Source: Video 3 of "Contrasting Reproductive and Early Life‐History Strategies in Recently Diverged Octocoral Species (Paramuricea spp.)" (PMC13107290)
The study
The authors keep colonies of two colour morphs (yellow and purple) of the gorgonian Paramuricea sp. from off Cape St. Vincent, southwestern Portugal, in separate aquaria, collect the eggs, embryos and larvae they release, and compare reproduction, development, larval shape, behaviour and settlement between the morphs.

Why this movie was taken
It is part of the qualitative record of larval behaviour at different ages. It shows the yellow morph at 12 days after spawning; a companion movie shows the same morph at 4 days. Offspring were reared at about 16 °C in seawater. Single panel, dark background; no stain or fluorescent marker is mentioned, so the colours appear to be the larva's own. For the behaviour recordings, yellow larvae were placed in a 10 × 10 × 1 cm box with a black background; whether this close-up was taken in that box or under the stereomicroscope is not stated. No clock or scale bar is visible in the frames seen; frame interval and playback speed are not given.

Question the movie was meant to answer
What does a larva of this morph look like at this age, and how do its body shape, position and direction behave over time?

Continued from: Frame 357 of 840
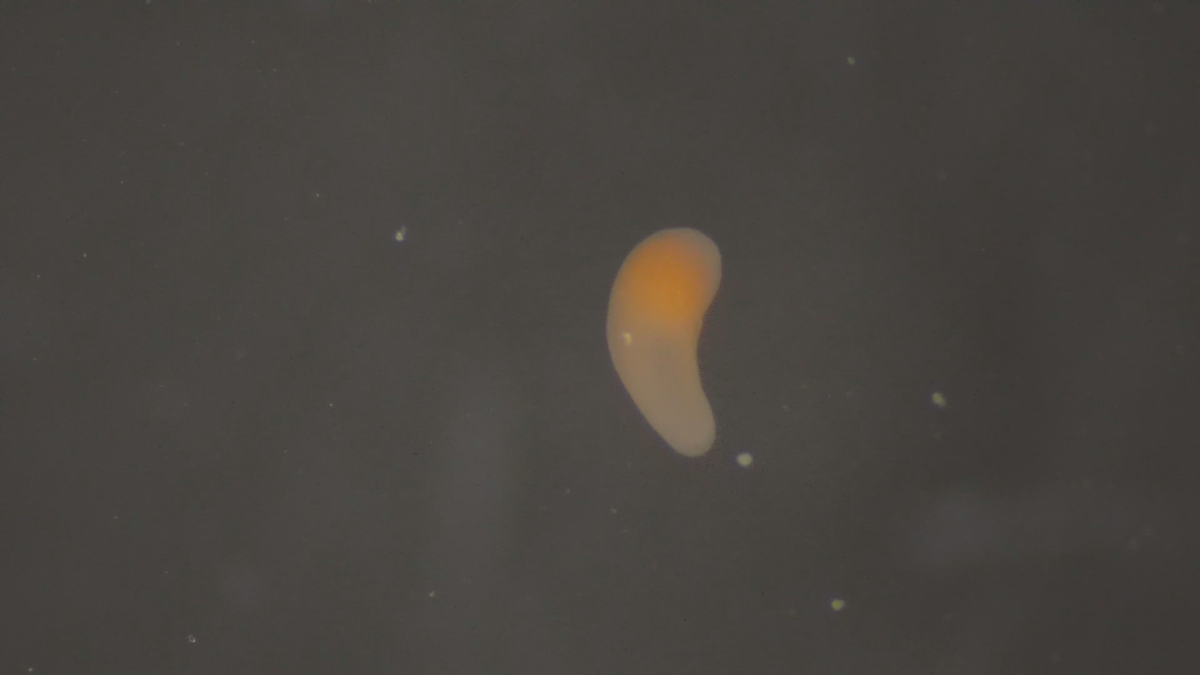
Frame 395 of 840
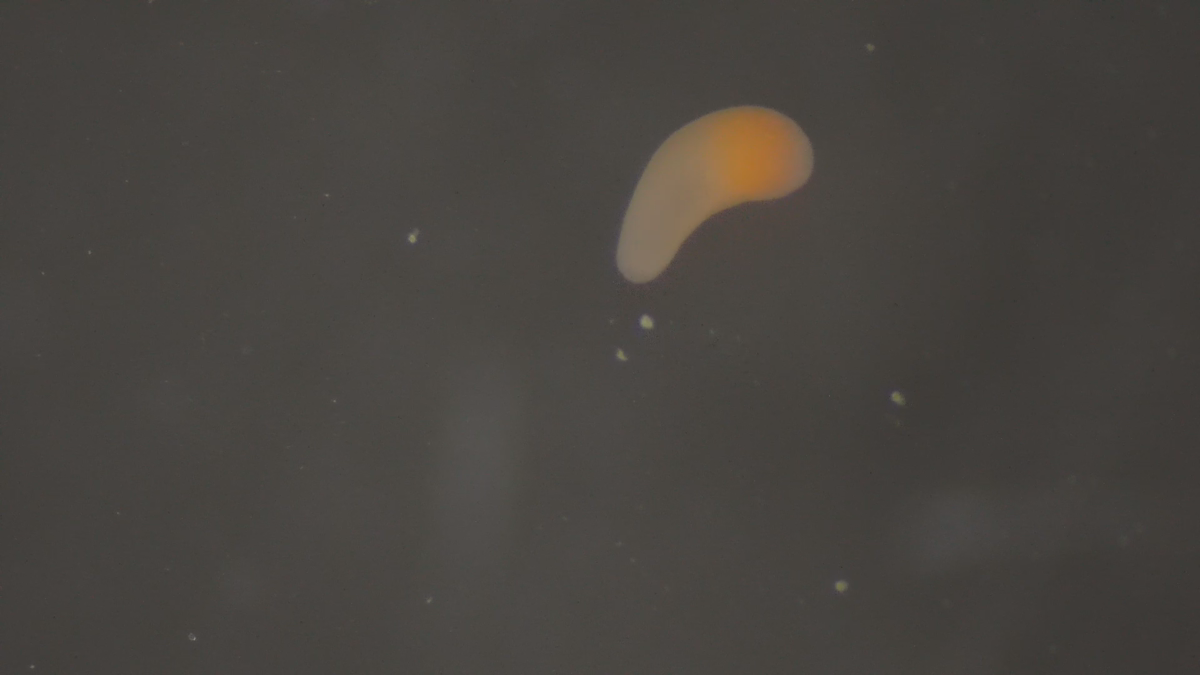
The planula keeps circling, turning roughly another 55–60° toward its concave flank, or about 640° since the start, while advancing about 0.7 of a body length. Its turn has slowed a little, from about 1.65° per frame on the first lap to about 1.45°, while its forward pace is unchanged, so the arc is opening out. Yet the concavity deepens slightly and smoothly rather than easing, so the amount of bend does not by itself set how tightly the larva turns; an uneven ciliary beat, tilt or contact with a surface may matter too.

The particle over the outer flank stays nearly in place as the body slides past, then moves a short way backward once it nears and clears the narrow end. This repeat again fits ciliary flow shed rearward and shows no capture. The trailing particle draws level with it, then leaves it behind while keeping nearly the same gap from the larva, as a mucus tether predicts.

More distant particles drift in different directions, so uniform background flow alone cannot explain them; the larva's stirring probably contributes.

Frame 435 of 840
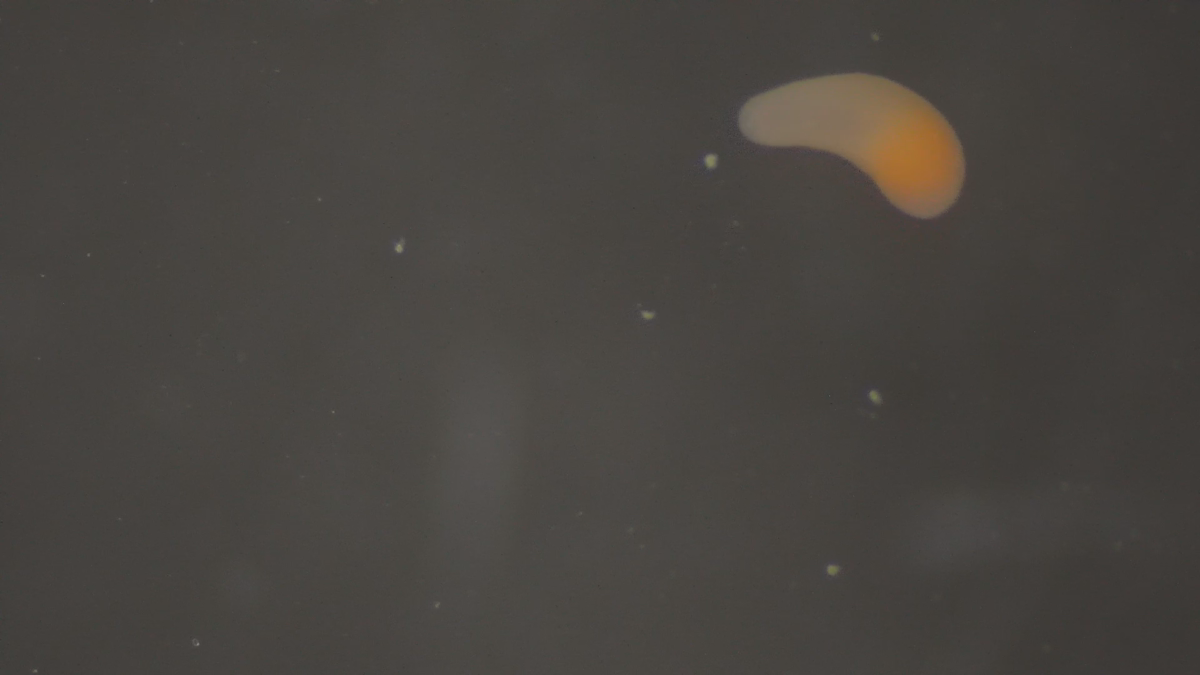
The planula has almost completed a second circle, turning roughly another 60° toward its concave flank, or about 700° since the start, while advancing about 0.7 of a body length. Its turning bias persists for a second lap, so a brief avoidance turn becomes an unlikely explanation. A lasting asymmetry in body shape, ciliary beating or both would fit better. The bias is slightly weaker than on the first lap: the larva turns about 1.4° per frame on a wider arc.

The body shape still does not pulse. The concavity grows by a few per cent and the body looks slightly longer, as it did at this point of the first lap, which suggests a small, repeatable change of tilt or slow stretch around the circle.

The trailing particle keeps the place it has held all along, just behind and to the inner side of the narrow end, with its gap only slightly wider. A flexible mucus thread would allow this. The free particle creeps in the same direction but falls much farther behind, consistent with only a weak wake.

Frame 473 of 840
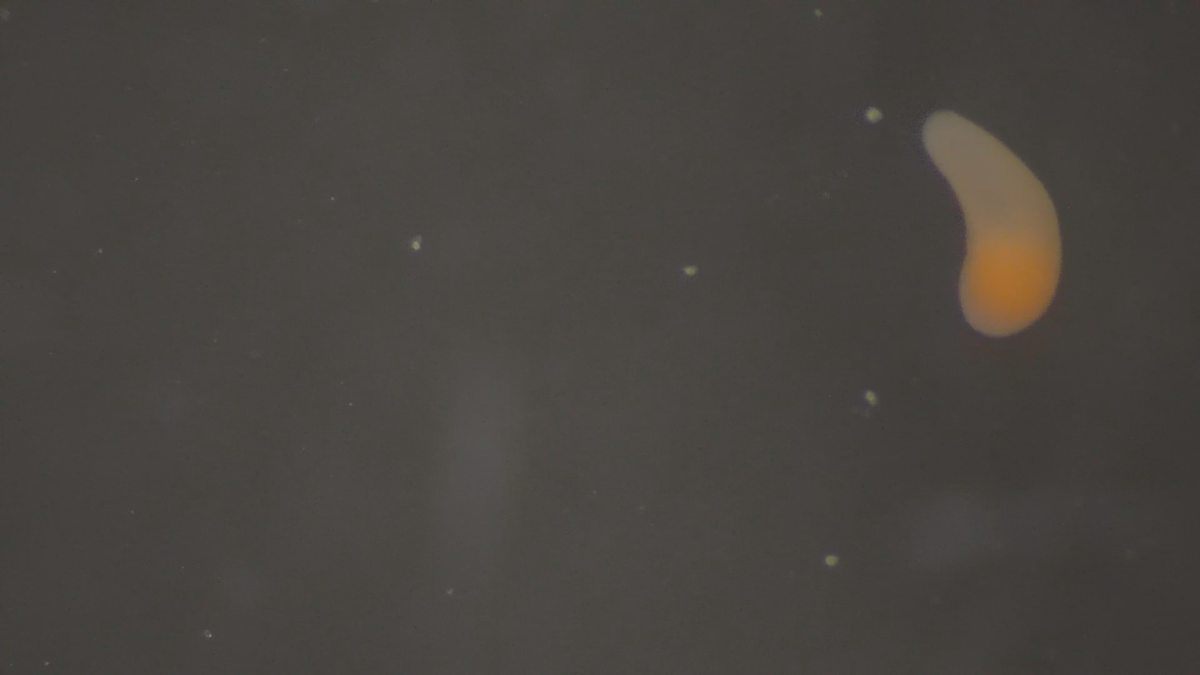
The planula completes its second full circle near frame 451 and starts a third, turning roughly another 50° toward its concave flank, or about 750° since the start, while advancing about 0.7 of a body length. The turn has slowed further, to about 1.3° per frame, although forward pace holds, so the larva follows the widest arc so far. It does so while the body is at its longest and most curved, about 5% longer than at the start. A weaker bend therefore cannot explain the wider arc; a change in ciliary balance, tilt or drag at the rear could.

The trailing particle stays on the inner side of the rear, but its gap widens by nearly a fifth. It still follows at the larva's own pace, which favours a mucus tether that may be beginning to stretch. The freer particle follows in the same general direction but falls farther behind. A particle on the inner side of the front's path barely moves, so the larva's stirring is weak at that distance.

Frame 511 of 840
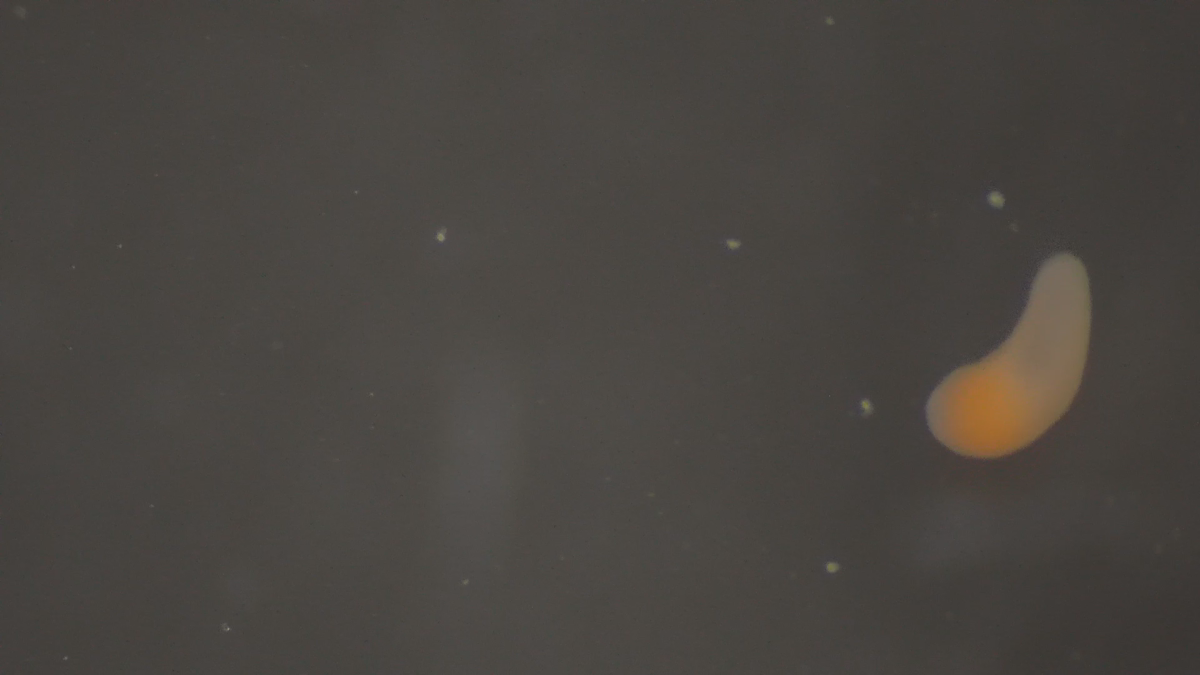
The planula abruptly tightens its turn. Until about frame 490 it swings at only about 1.25° per frame, the slowest so far; within some 20 frames it reaches about 1.75°, an increase of about 40%. Over the interval it turns roughly 55°, for about 805° since the start, while advancing a little over 0.6 of a body length. The body does not bend more to do this: its concavity eases by about a tenth. The faster turn must have another source.

The trailing particle changes behaviour at the same moment. Its gap, nearly steady at first, grows by almost half, and it slows from the larva's pace to about two-thirds of it. A fainter speck beside the narrow tip also falls back. A mucus thread may be stretching or slipping, and the loss of its drag on the inner side of the rear could have freed the turn, but this coincidence happens only once.

Distant particles drift slowly in one shared direction, so slight background flow probably contributes. A particle ahead is just beginning to be nudged outward, and the front neither slows nor veers away.

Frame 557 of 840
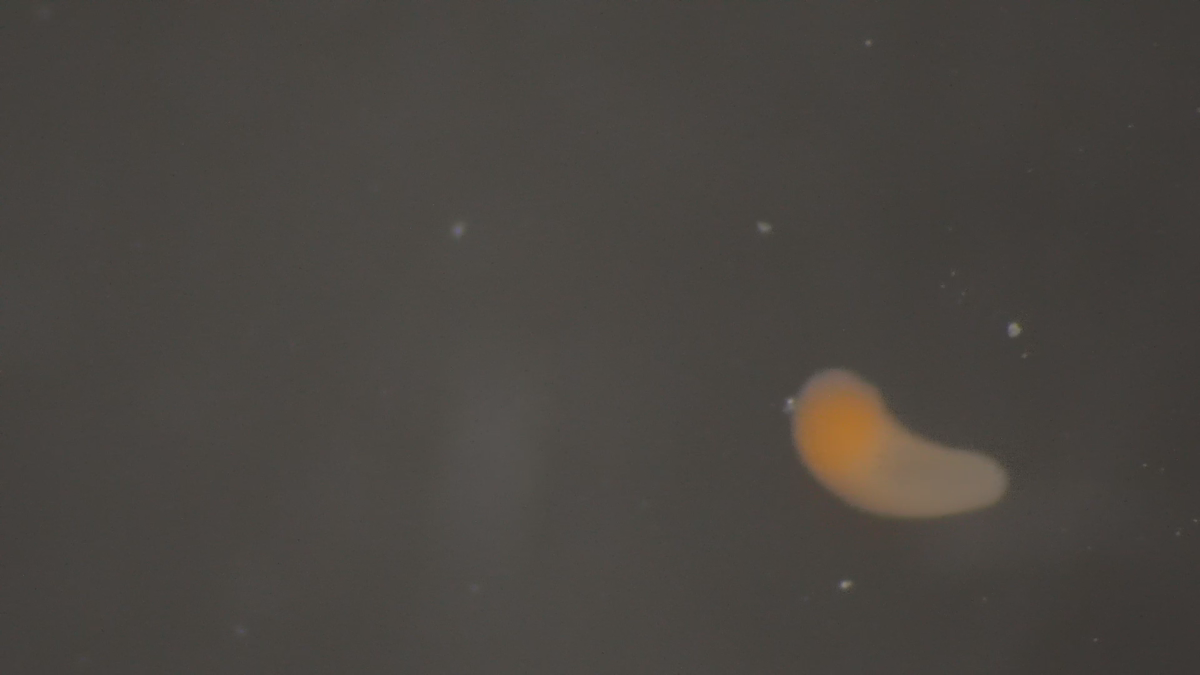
The planula holds its tightened turn, swinging roughly another 80° toward its concave flank over this slightly longer interval, or about 885° since the start, while advancing about 0.7 of a body length. At just over 1.7° per frame it turns as fast as on the first lap, so its bias has not faded. Its curvature stays slightly shallower than during the slow, wide arc, with no hooking of the front, which again separates turning rate from the depth of the bend.

The particle ahead is pushed outward, faster as the gap closes, until it lies at the outer flank beside the pigment, but the larva neither stops nor recoils. By the end this particle is sharp while the larva's outline is soft, so the two probably lie at different depths and displaced water, rather than contact, may have moved it.

The trailing particle's gap grows by about another two-thirds as it cuts inside the larva's arc. It still follows at a steady pace, well above that of distant particles, and its fainter speck travels with it. A stretching or slipping mucus thread remains plausible, but the old fixed-gap evidence no longer applies.

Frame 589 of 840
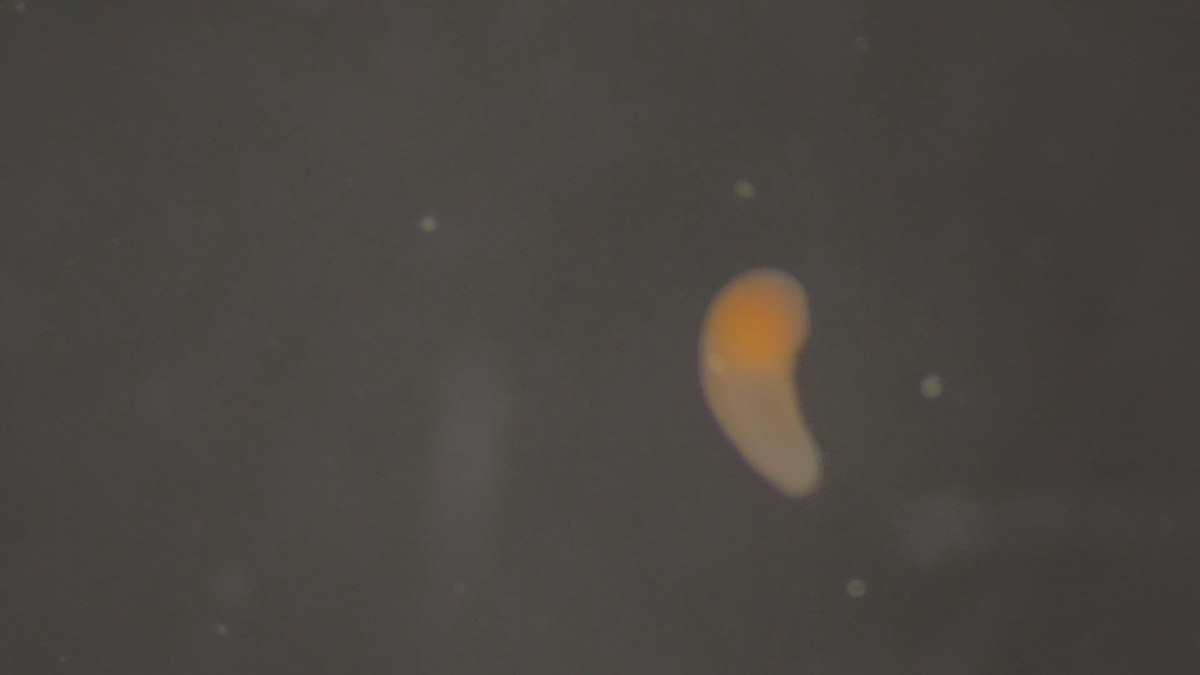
The planula holds the same turning bias, swinging roughly another 55° toward its concave flank, or about 935–940° since the start, and advancing a little over 0.6 of a body length. Its comma shape is unchanged within what the shifting focus allows, so no bending stroke accompanies the turn.

The particle at the outer flank is carried a short way outward, then nearly stalls as the body slides past, ending over the border between pigment and pale mid-body. It is again neither held in place nor avoided.

The trailing particle all but stops falling behind: its gap widens by only about another 5%. It now lies well inside the circle, opposite the concave flank, and swings round almost in step with the larva. A mucus thread pulled taut would do this, though water turning inside the loop might too. By the end the larva softens and the particles blur into broad discs, so some lie at other depths and apparent contacts remain uncertain.

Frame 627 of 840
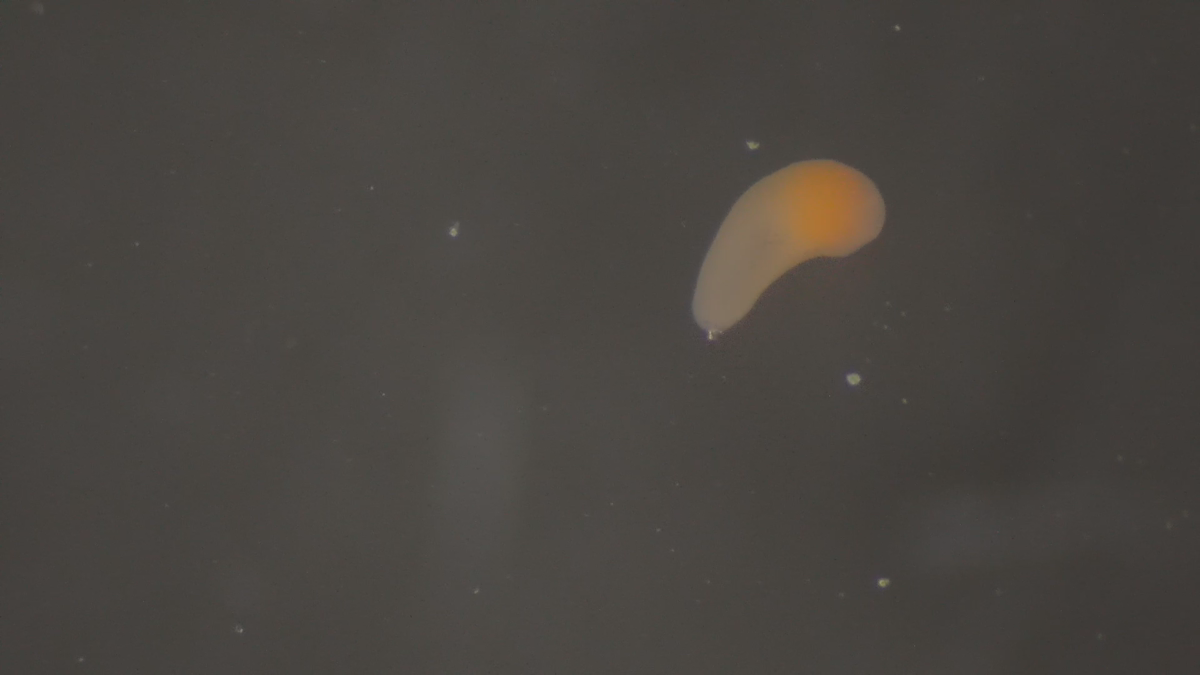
The planula keeps its turning bias well into the third circle, swinging roughly another 60–65° toward the same flank, or about 1000° since the start, while advancing a little over 0.6 of a body length. Once focus returns, it shows the same length and width as before and nearly the same bend. The larva has thus held one posture for most of three laps, which fits a stable body form propelled by continuous ciliary thrust.

The particle over the outer flank stays sharp and almost in place as the body slides beneath it, reaching the narrow end without being held or avoided. Another, ahead, is pushed outward by the convex side.

The trailing particle keeps its gap to within about 5% and its bearing from the body hardly changes, so it revolves at the larva's own rate. Refocusing reveals faint specks farther inside, close to the centre of the circle, that move less. Anything turning with the larva would move slowly there, so they do not yet separate a mucus thread from a rotating eddy.

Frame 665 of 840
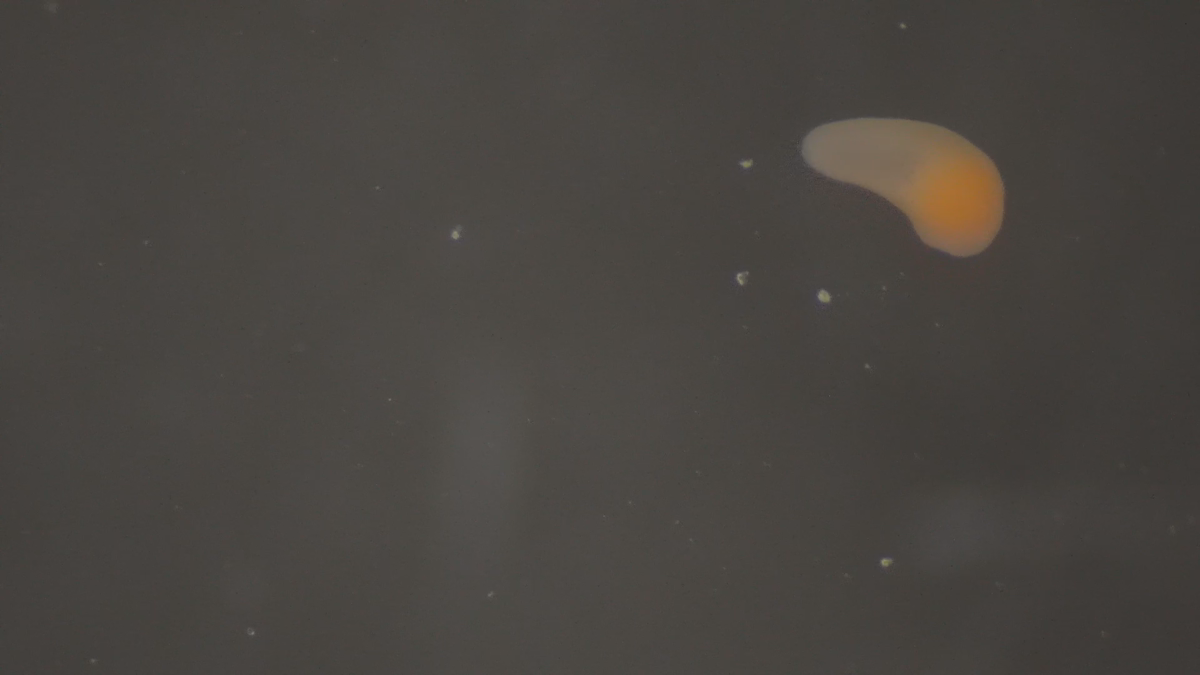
The planula keeps its turning bias, swinging roughly another 60–65° toward the same flank, or about 1065° since the start, nearly three circles, while advancing about 0.6 of a body length. For the first time its outline changes markedly: it becomes about 6% shorter and its concavity about a fifth shallower, without thickening. A contracting body that kept its volume should widen, so the larva is probably tilting or rolling out of the viewing plane, with some real straightening possible. The turn rate does not fall, further evidence that the visible bend is not what sets it.

The particle at the narrow end comes free at once, confirming that it was not held. Another, on the convex side, meets or overlaps the pale rear, shifts backward past the narrow tip, then nearly stalls, again fitting ciliary flow shed rearward.

The trailing particle keeps its gap nearly constant, but the newly freed particle follows too, covering about 70% of its distance, and fainter specks also shift. Stirred water may therefore account for part of this following, although a thread remains possible.

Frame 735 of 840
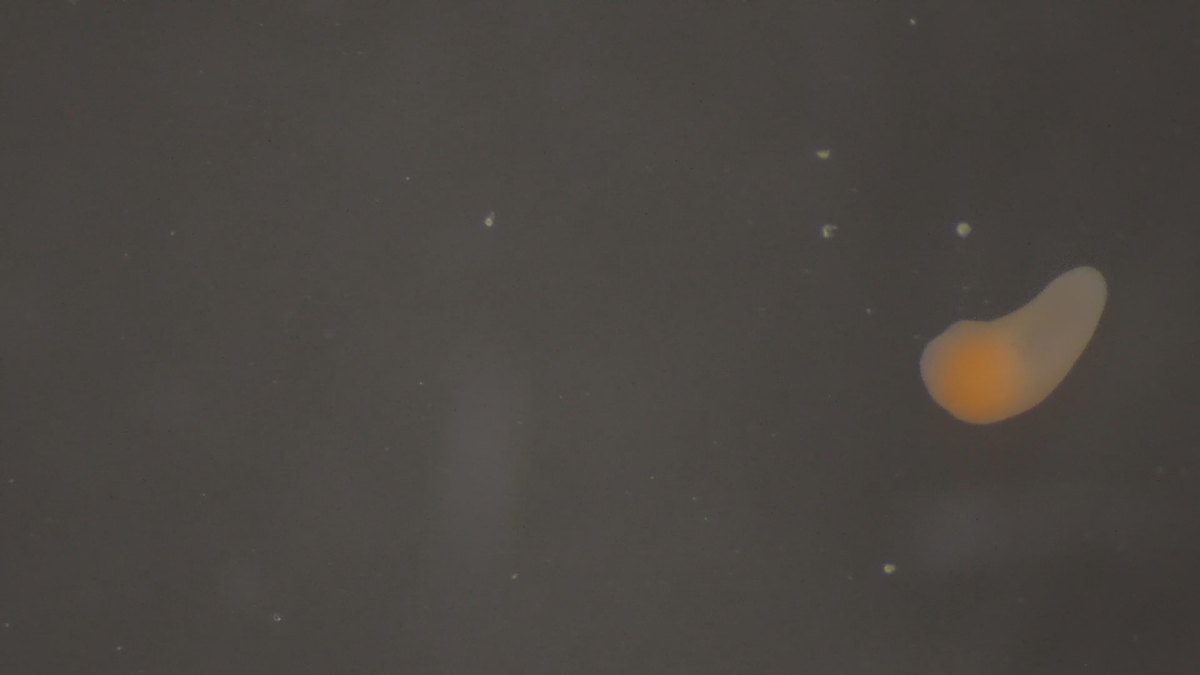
The planula completes its third circle near frame 675 and begins a fourth, swinging roughly another 120° toward the same flank, or about 1185° since the start. Each of its three laps took 219–232 frames, so the asymmetry that turns it is stable. Its visible forward pace, however, is about 15–20% lower than on earlier laps, so the circle is tightening.

The body stays foreshortened and only shallowly curved, losing a little more length, mostly from the pale rear, while its width holds. The leading end looks blunter, with an angular inner shoulder. Shorter outline and slower visible travel together suggest that the larva is pitching out of the viewing plane, though real slowing and contraction cannot be excluded. The front does not hook inward.

The trailing particle keeps its bearing from the body and its gap narrows slightly. Its neighbours move in the same general direction but cover half to two-thirds of its distance, and remoter ones much less. That gradient shows water stirred by the larva, with slight background drift, but following in step with the body still allows a mucus thread.

